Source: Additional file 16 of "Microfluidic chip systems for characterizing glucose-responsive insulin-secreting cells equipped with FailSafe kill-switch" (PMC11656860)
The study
The authors made a cell line (FSβiPLCs) from mouse pancreatic β cells by interrupted reprogramming and linked a drug-inducible suicide gene, HSV-TK, with mCherry, to the cell-division gene Cdk1. The switch is designed to make dividing cells sensitive to the prodrug ganciclovir (GCV). They test the cells in microfluidic chips.

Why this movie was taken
To compare GCV doses side by side in 3D. Cells are embedded in alginate in a central chamber (550 µm wide) between micropillar arrays; medium flows in side channels and GCV diffuses inward. Four columns: no GCV, 1, 20 and 50 µM. Top row: confocal time-lapse; red is mCherry (living cells), blue is DAPI in the medium, which stains the nuclei of dead cells. Bottom row: graphs of apparent cell viability (%) against time, drawn as the movie runs. Each panel's printed clock starts at 0 h and ends near 131 h. No scale bar is visible.

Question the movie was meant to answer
Does GCV affect the viability of these cells in the 3D chip, and how do extent and timing compare between doses?

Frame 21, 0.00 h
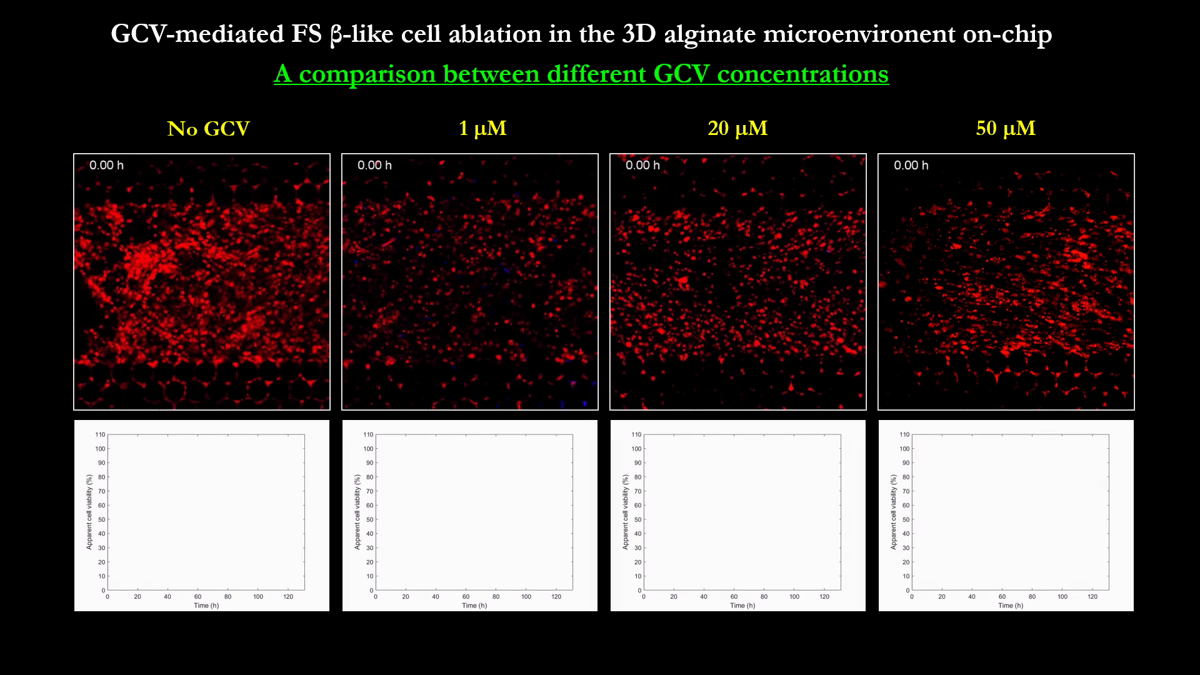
These reprogrammed β-like cells carry their own kill-switch: because HSV-TK and mCherry are tied to Cdk1, a cell in the division programme should make both the suicide enzyme and the reporter. From other work, HSV-TK adds the first phosphate to GCV and cellular kinases add the rest; the resulting nucleotide enters replicating DNA, breaks or blocks it, and leads to arrest or apoptosis (PMC8685296). Death should therefore wait for the drug to be activated and meet S phase, so I would expect a lag of many hours rather than immediate lysis; crossing about 275 µm of alginate should add only minutes for so small a molecule. Dose should matter until drug entry, enzyme or cycling rate becomes limiting.

At 0 h the cells are overwhelmingly alive in all four chambers: mCherry-positive cells fill the gel, with some lodged between the micropillars, and the viability graphs are still empty. DAPI, which enters only when membranes fail, marks about a dozen nuclei in the 1 µM chamber and almost none elsewhere, probably from loading or embedding stress rather than GCV. The populations do not start equal: the untreated cells are densest and partly clustered, while the 1 µM chamber shows the fewest and dimmest mCherry cells (about 290 against about 510), which could mean fewer cells or a weaker reporter. Each chamber is best judged against its own start. Later mCherry loss could also reflect reduced Cdk1 expression, making DAPI uptake the firmer sign of death.

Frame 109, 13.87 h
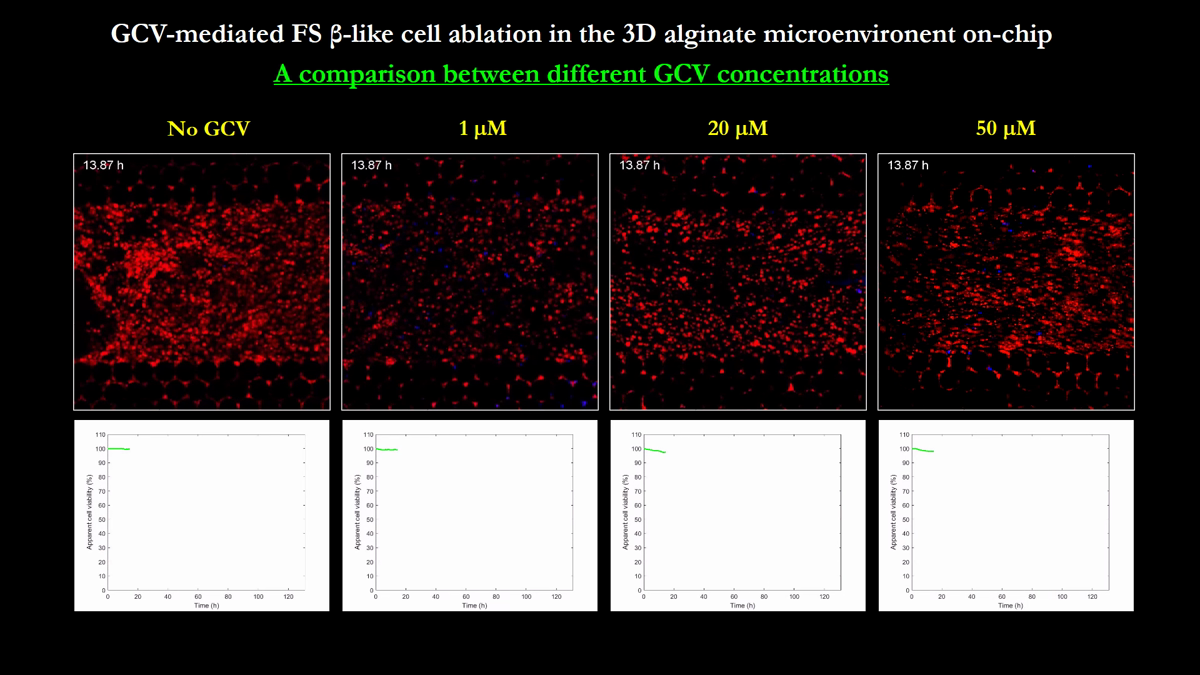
The kill-switch is still mostly in its lag: after almost 14 h nearly all cells keep their membranes sealed and their mCherry, even at 50 µM. Viability stays near 100% without GCV, slips by less than about 1% at 1 µM, and falls to roughly 97–98% at 20 and 50 µM. In the 50 µM chamber, DAPI-positive nuclei begin appearing singly within the first several hours and slowly accumulate to about nine, both beside the micropillars and deeper in the gel.

These first deaths do not follow dose. The 1 µM chamber gains at least as many (from about 11 to 25 DAPI-positive nuclei) as the 50 µM chamber, and the 20 µM chamber only one or two. Damage from loading and embedding is therefore at least as likely as GCV, though some 50 µM cells may already have been caught in S phase. The untreated cells show no such nuclei, so any such stress must differ between chambers.

The long wait for GCV is probably intracellular: phosphorylation, entry into replication, then apoptosis and late membrane failure, which DAPI reports last.

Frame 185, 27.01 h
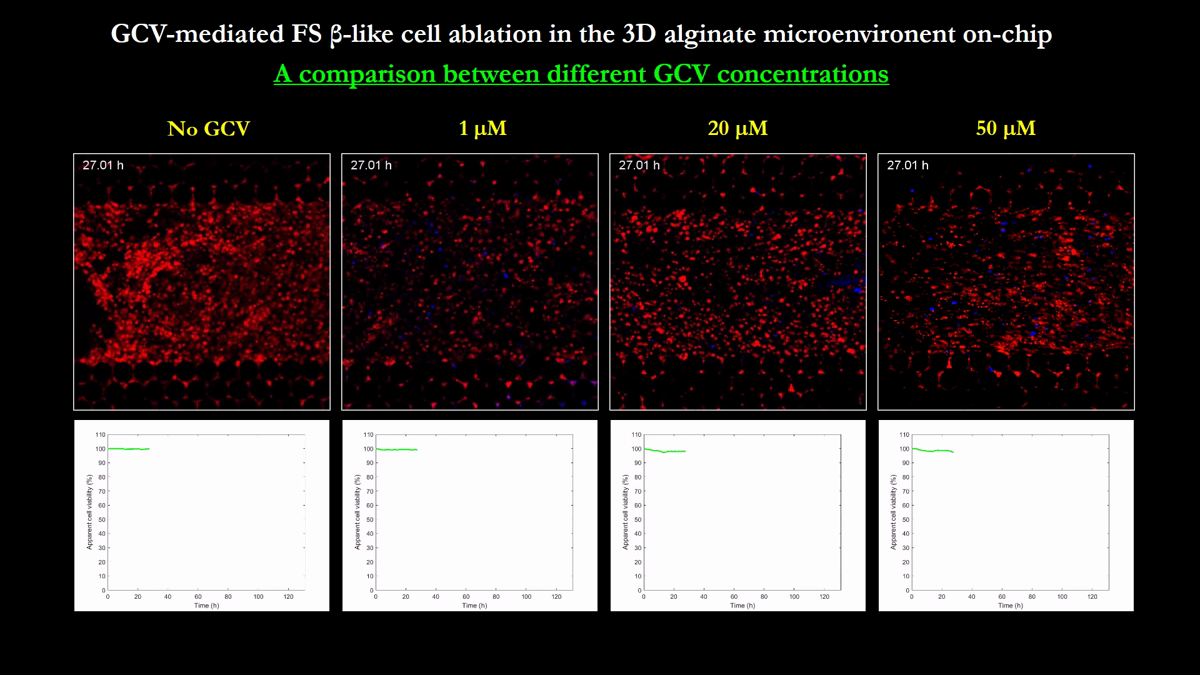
The cells remain in the lag more than a day into exposure, with only a trickle of membrane failure. At 50 µM, single DAPI-positive nuclei keep appearing, from about nine to nearly 30, both among the micropillars and deep in the gel. Their scatter, with no front advancing from the side channels, supports cell-by-cell timing over drug supply. Viability there is still about 97–98%, and the untreated cells and the 1 µM cells stay near 99–100%.

The reporter changes before the membranes do. At 50 µM the area showing mCherry shrinks by roughly a fifth since 14 h, far more than the new dead nuclei account for, while it holds steady in the 20 µM and untreated chambers. Some cells may be shrinking or turning Cdk1 down before they die. But the 1 µM chamber also loses about a tenth, so this does not follow dose, and focus is not excluded.

The early dip at 20 µM has levelled off, with viability recovering slightly to about 98%. Dead cells cannot recover, so the graph is not a count of survivors; in the paper's companion movies it behaves roughly like mCherry area divided by mCherry plus DAPI area. The DAPI patch near one end of that chamber is local and diffuse, perhaps damaged cells or debris.

In other HSV-TK cells, GCV-loaded cells can finish one division and fail in the next S phase; a similar delay may operate here.

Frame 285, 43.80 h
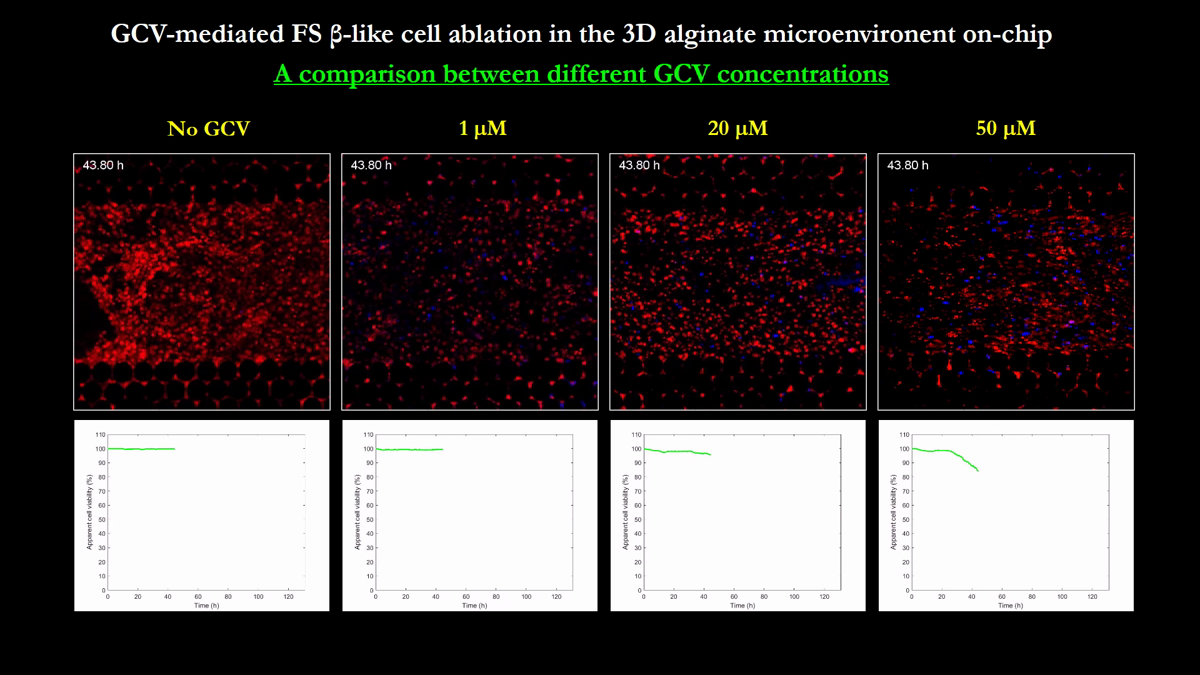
The kill-switch has now moved from lag into sustained killing at 50 µM. Viability there falls steadily from about 97–98% to 84%, about 0.8% per hour, as DAPI-positive nuclei rise from nearly 30 to about 70 throughout the gel and mCherry-positive cells thin out. The curve was already bending just before 27 h, so I placed the end of the lag slightly too late. A steady slope rather than a sudden collapse fits an unsynchronised population whose cells reach lethal replication stress at different times. mCherry again falls faster than DAPI rises, so some cells may lose the reporter well before their membranes fail. The few spots where DAPI and mCherry coincide are no more than chance overlap would give.

The 20 µM cells begin a shallower decline some 7–10 h later, reaching about 96%, as DAPI-positive nuclei rise from about seven to 50 while mCherry is still nearly intact. Slower build-up of phosphorylated GCV could explain the delay, though cycling rates may also differ between chambers. The 1 µM cells stay near 99–100% on the graph although about 37 nuclei take up DAPI, roughly 25 of them since the start, so the graph underweights deaths in this chamber. Untreated cells remain near 100%, which argues against general chip stress as the main killer.

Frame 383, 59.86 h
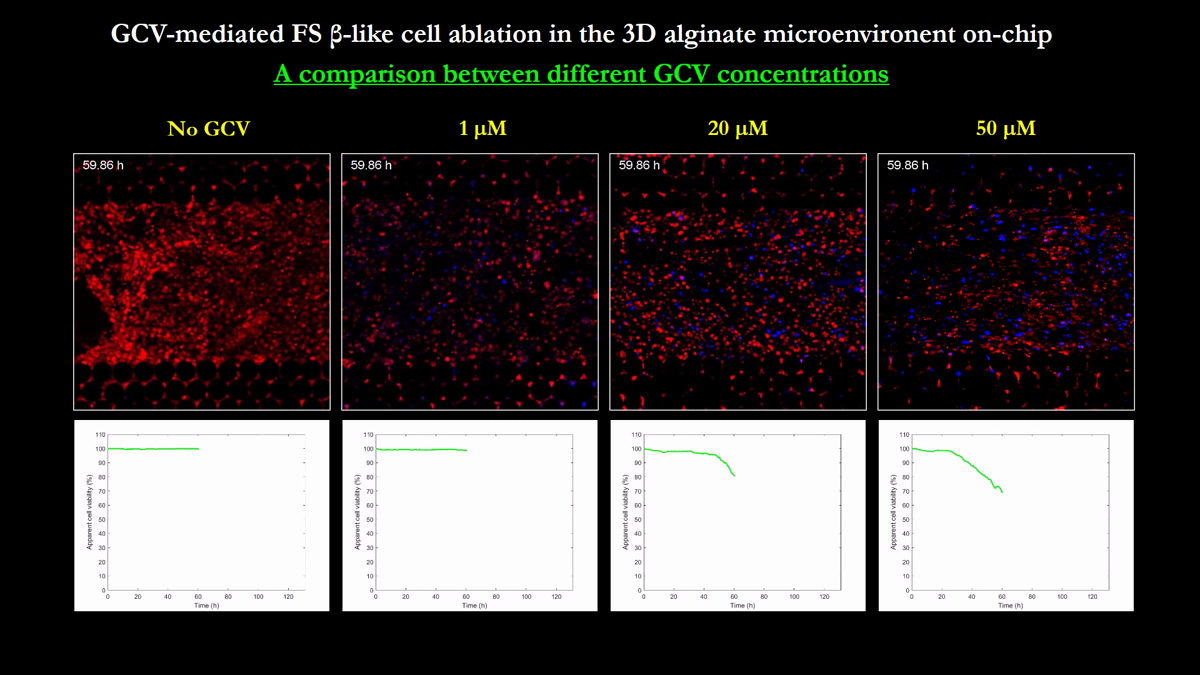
The kill-switch has now fully engaged at 20 µM: viability there drops from about 96% to 81%, most of it after 50 h, as DAPI-positive nuclei double to about 110 throughout the gel among cells that still hold mCherry. I called this decline shallow, but that was only its onset; by 60 h it is at least as steep as at 50 µM. The 20 µM cells trail the 50 µM cells by roughly 13–15 h at matching viability, so dose seems mainly to set when killing starts. Probably a lower dose takes longer to build a lethal load of phosphorylated GCV, after which cell cycling or HSV-TK level limits the pace.

At 50 µM, cells keep dying at nearly 1% per hour, down to about 69%. A brief halt near 55–57 h is probably measurement noise.

The 1 µM cells still score near 99%, yet their DAPI-positive nuclei rise from about 37 to 63 after many hours of near-standstill. Killing may therefore be starting at this dose too, ahead of the graph. Untreated cells stay near 100% with no such nuclei.

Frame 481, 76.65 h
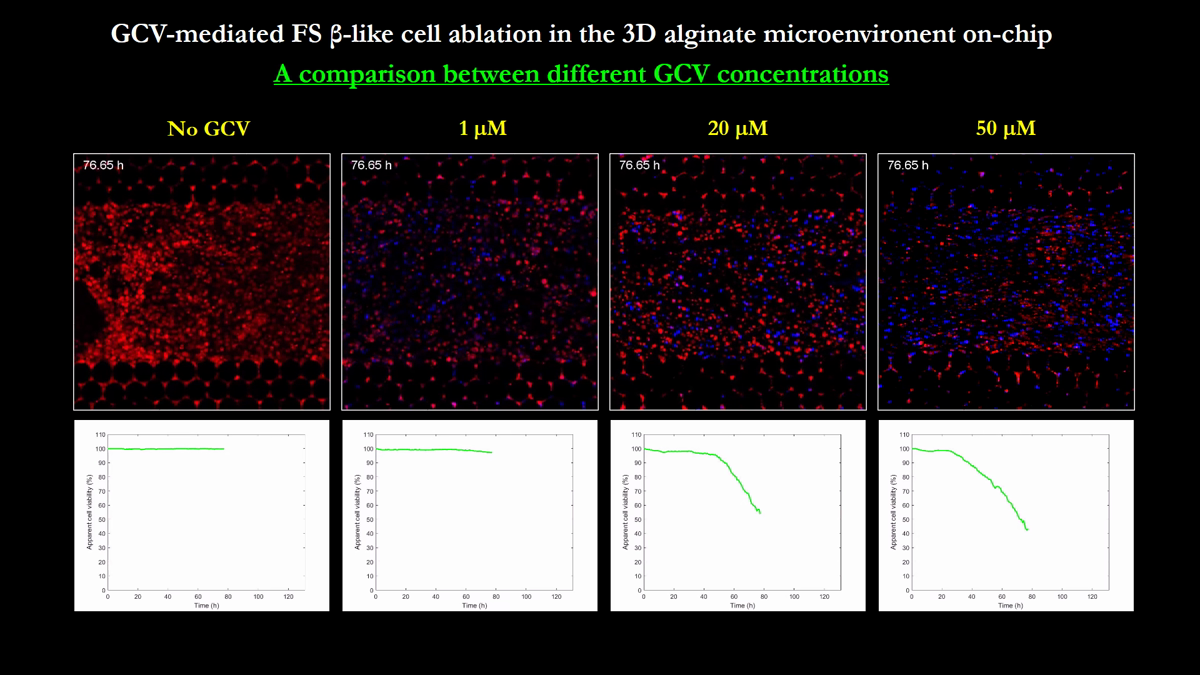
Killing has speeded up at both effective doses. Viability falls by about 26 points at each, from 81% to about 55% at 20 µM and from 69% to about 43% at 50 µM, or roughly 1.6% per hour. At 50 µM, DAPI-positive nuclei rise from about 125 to 230, twice the earlier pace, so more cells are now reaching membrane failure each hour, probably because more have replicated with a lethal drug load. The mCherry area there shrinks no faster than before, as if cells that lost their reporter earlier are only now becoming leaky. Transfer of phosphorylated GCV through gap junctions, known in other HSV-TK systems (PMC2898703), could add to this, but the movie cannot show it.

DAPI-positive nuclei now crowd the gel, yet the cells among the micropillars, nearest the drug, keep nearly all their mCherry, again pointing to differences between cells rather than supply.

The 20 µM cells now trail by only about 7–8 h, so the 13–15 h delay I described was not fixed.

The 1 µM cells slip only from 99% to about 97% on the graph, but their DAPI-positive nuclei nearly double, from about 63 to 117. Killing is clearly under way there, late and still modest; untreated cells stay near 100%.

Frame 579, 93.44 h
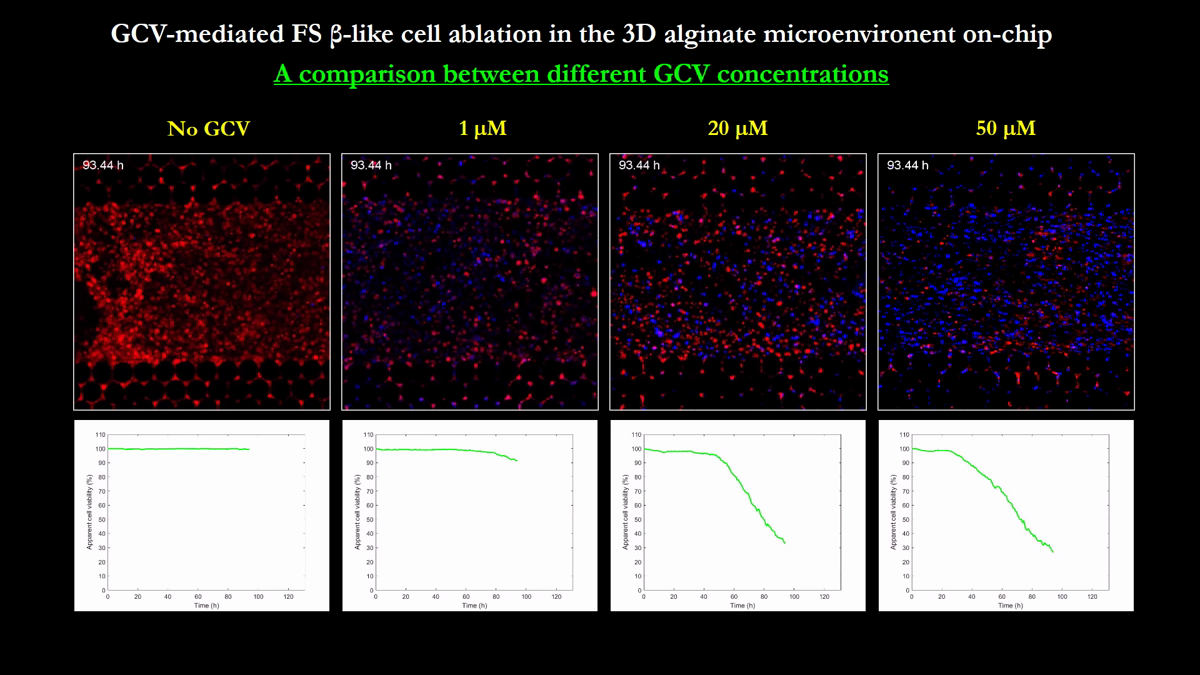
The kill-switch keeps killing at both effective doses, and the flattening of the graphs hides this. Viability falls from about 55% to 34% at 20 µM and from 43% to 27% at 50 µM, where the loss slows from roughly 1.6 to 0.9 points per hour. Yet DAPI-positive nuclei in the 50 µM gel rise from about 230 to 390, faster than in the previous interval, and at 20 µM they rise from about 170 to 230, as fast as before. A ratio of live to total signal flattens as dead signal accumulates, so the bend does not mean that deaths are slowing. At 50 µM more nuclei become leaky (about 165) than mCherry-positive cells are lost (about 60), so many of the newly dead had probably already lost visible mCherry, or never had enough to see.

The remaining mCherry-positive cells, including a patch in the chamber and others among the micropillars, may be slower cycling or low in HSV-TK; the images cannot say which.

The 20 µM cells trail by about 7 h, but now by only about 6 points, consistent with activation or cycling limiting both doses.

The 1 µM cells now decline faster, from about 97% to 91–92%, with DAPI-positive nuclei reaching about 165: a low load is slow to become lethal rather than harmless. Untreated cells stay near 100%, so time on chip alone does not explain it.

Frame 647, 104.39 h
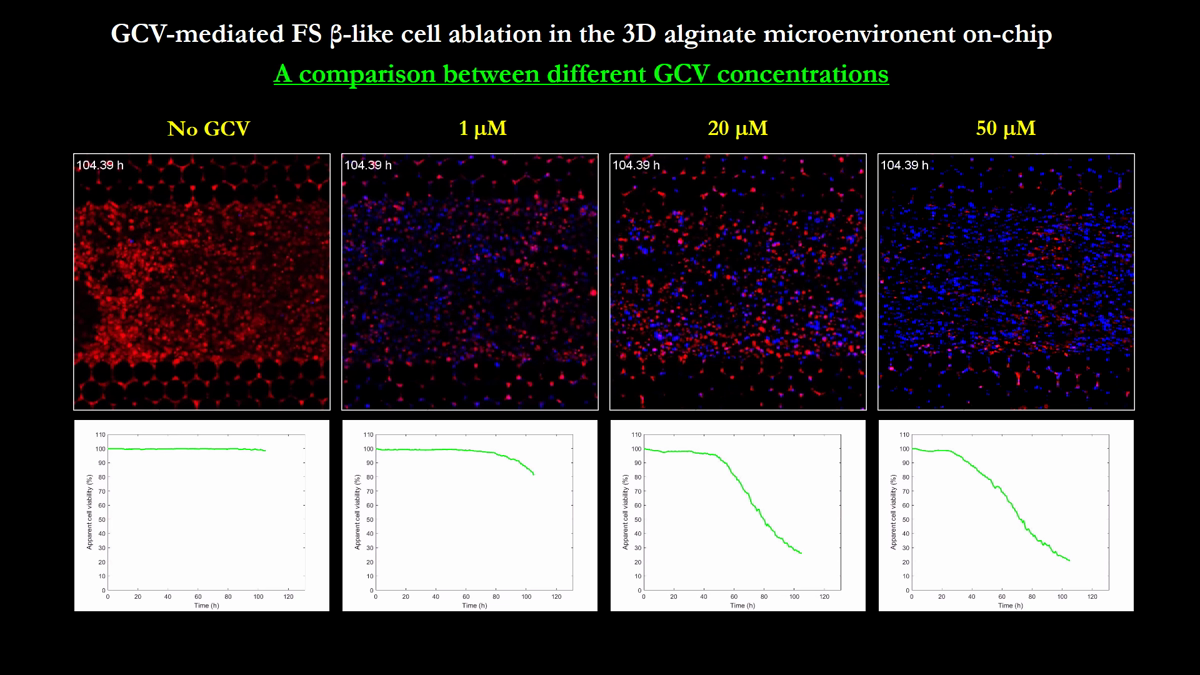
The kill-switch is now cutting viability fastest, in points lost, at the lowest dose. The 1 µM cells drop from about 91–92% to 82–83%, about 0.8% per hour and still steepening, as their DAPI-positive nuclei rise from about 165 to 240. They reach this level roughly 45 h after the 20 µM cells and nearly 60 h after the 50 µM cells, so low GCV mainly postpones killing, probably because lethal replication damage takes longer, perhaps several cycles, to build up.

At the effective doses the tail continues, from about 34% to 26% at 20 µM and from 27% to 21% at 50 µM. Membranes are still failing at both: about 40 more nuclei take up DAPI at 20 µM and about 80 at 50 µM, so the gentle slope does not by itself show resistance. At 20 µM some four-fifths of the starting number of mCherry-positive cells can still be seen although viability reads 26%, and more of them than chance predicts now carry DAPI. The graph is therefore not a count of living cells, and dead cells can keep mCherry for a time.

Untreated cells dip to about 98–99% with only a handful of DAPI-positive nuclei: slight late stress, far too small to explain the 1 µM loss.

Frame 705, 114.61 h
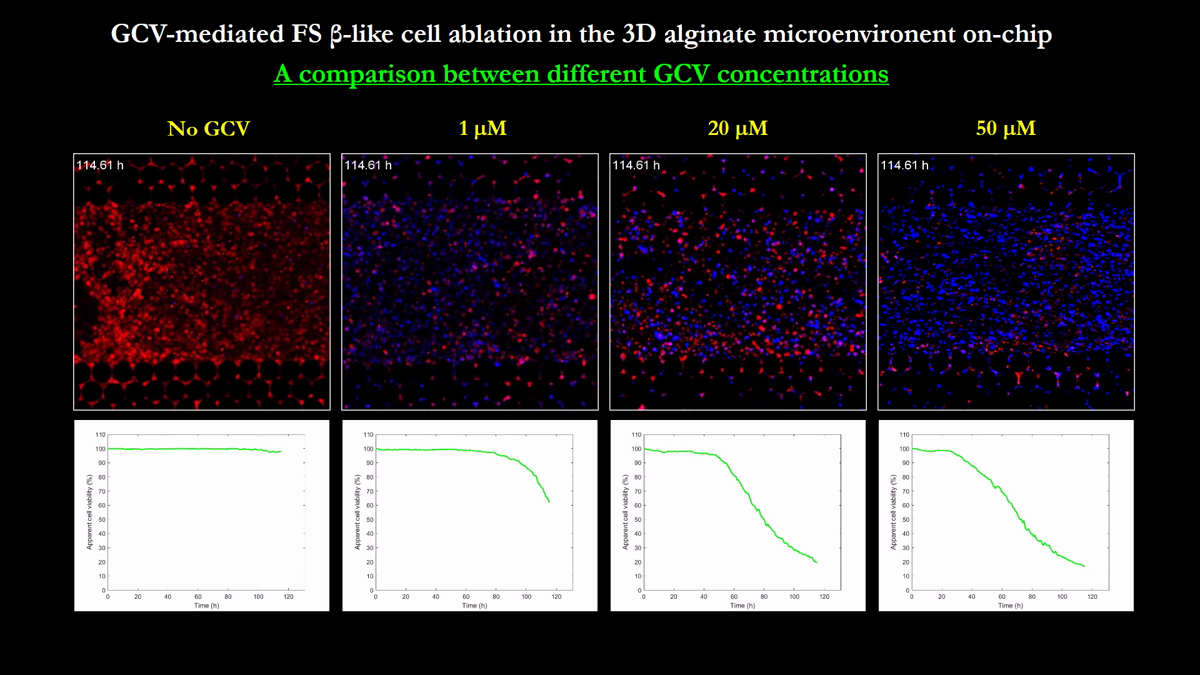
The kill-switch is now in full force at 1 µM. Viability there falls from about 82% to 63%, roughly 2% per hour and steeper than either higher dose sustained, as mCherry fades from many cells and DAPI-positive nuclei climb from about 240 to 380. That exceeds the roughly 290 mCherry-positive cells seen in this chamber at the start. The gel must therefore hold many cells that were too dim to see or arose during the long lag, so this chamber was less sparse than its reporter suggested. Death of cells with so little visible mCherry may mean that a little HSV-TK is enough given time, or that phosphorylated GCV reaches them from neighbours, as gap junctions allow in other HSV-TK systems (PMC8685296). Low GCV probably delays the lethal load without making the killing milder; a long wait may also bring more cells to the threshold together.

The effective doses nearly converge, from about 26% to 20% at 20 µM and 21% to 17% at 50 µM, with dozens more DAPI-positive nuclei at each. In the 50 µM gel, the same patch and some cells by the micropillars still hold mCherry; they may be slow-cycling or low-HSV-TK survivors, or dead cells that have kept the reporter.

Untreated cells stay near 98%, with about a dozen DAPI-positive nuclei among some 500 cells, so late chip stress is real but minor.

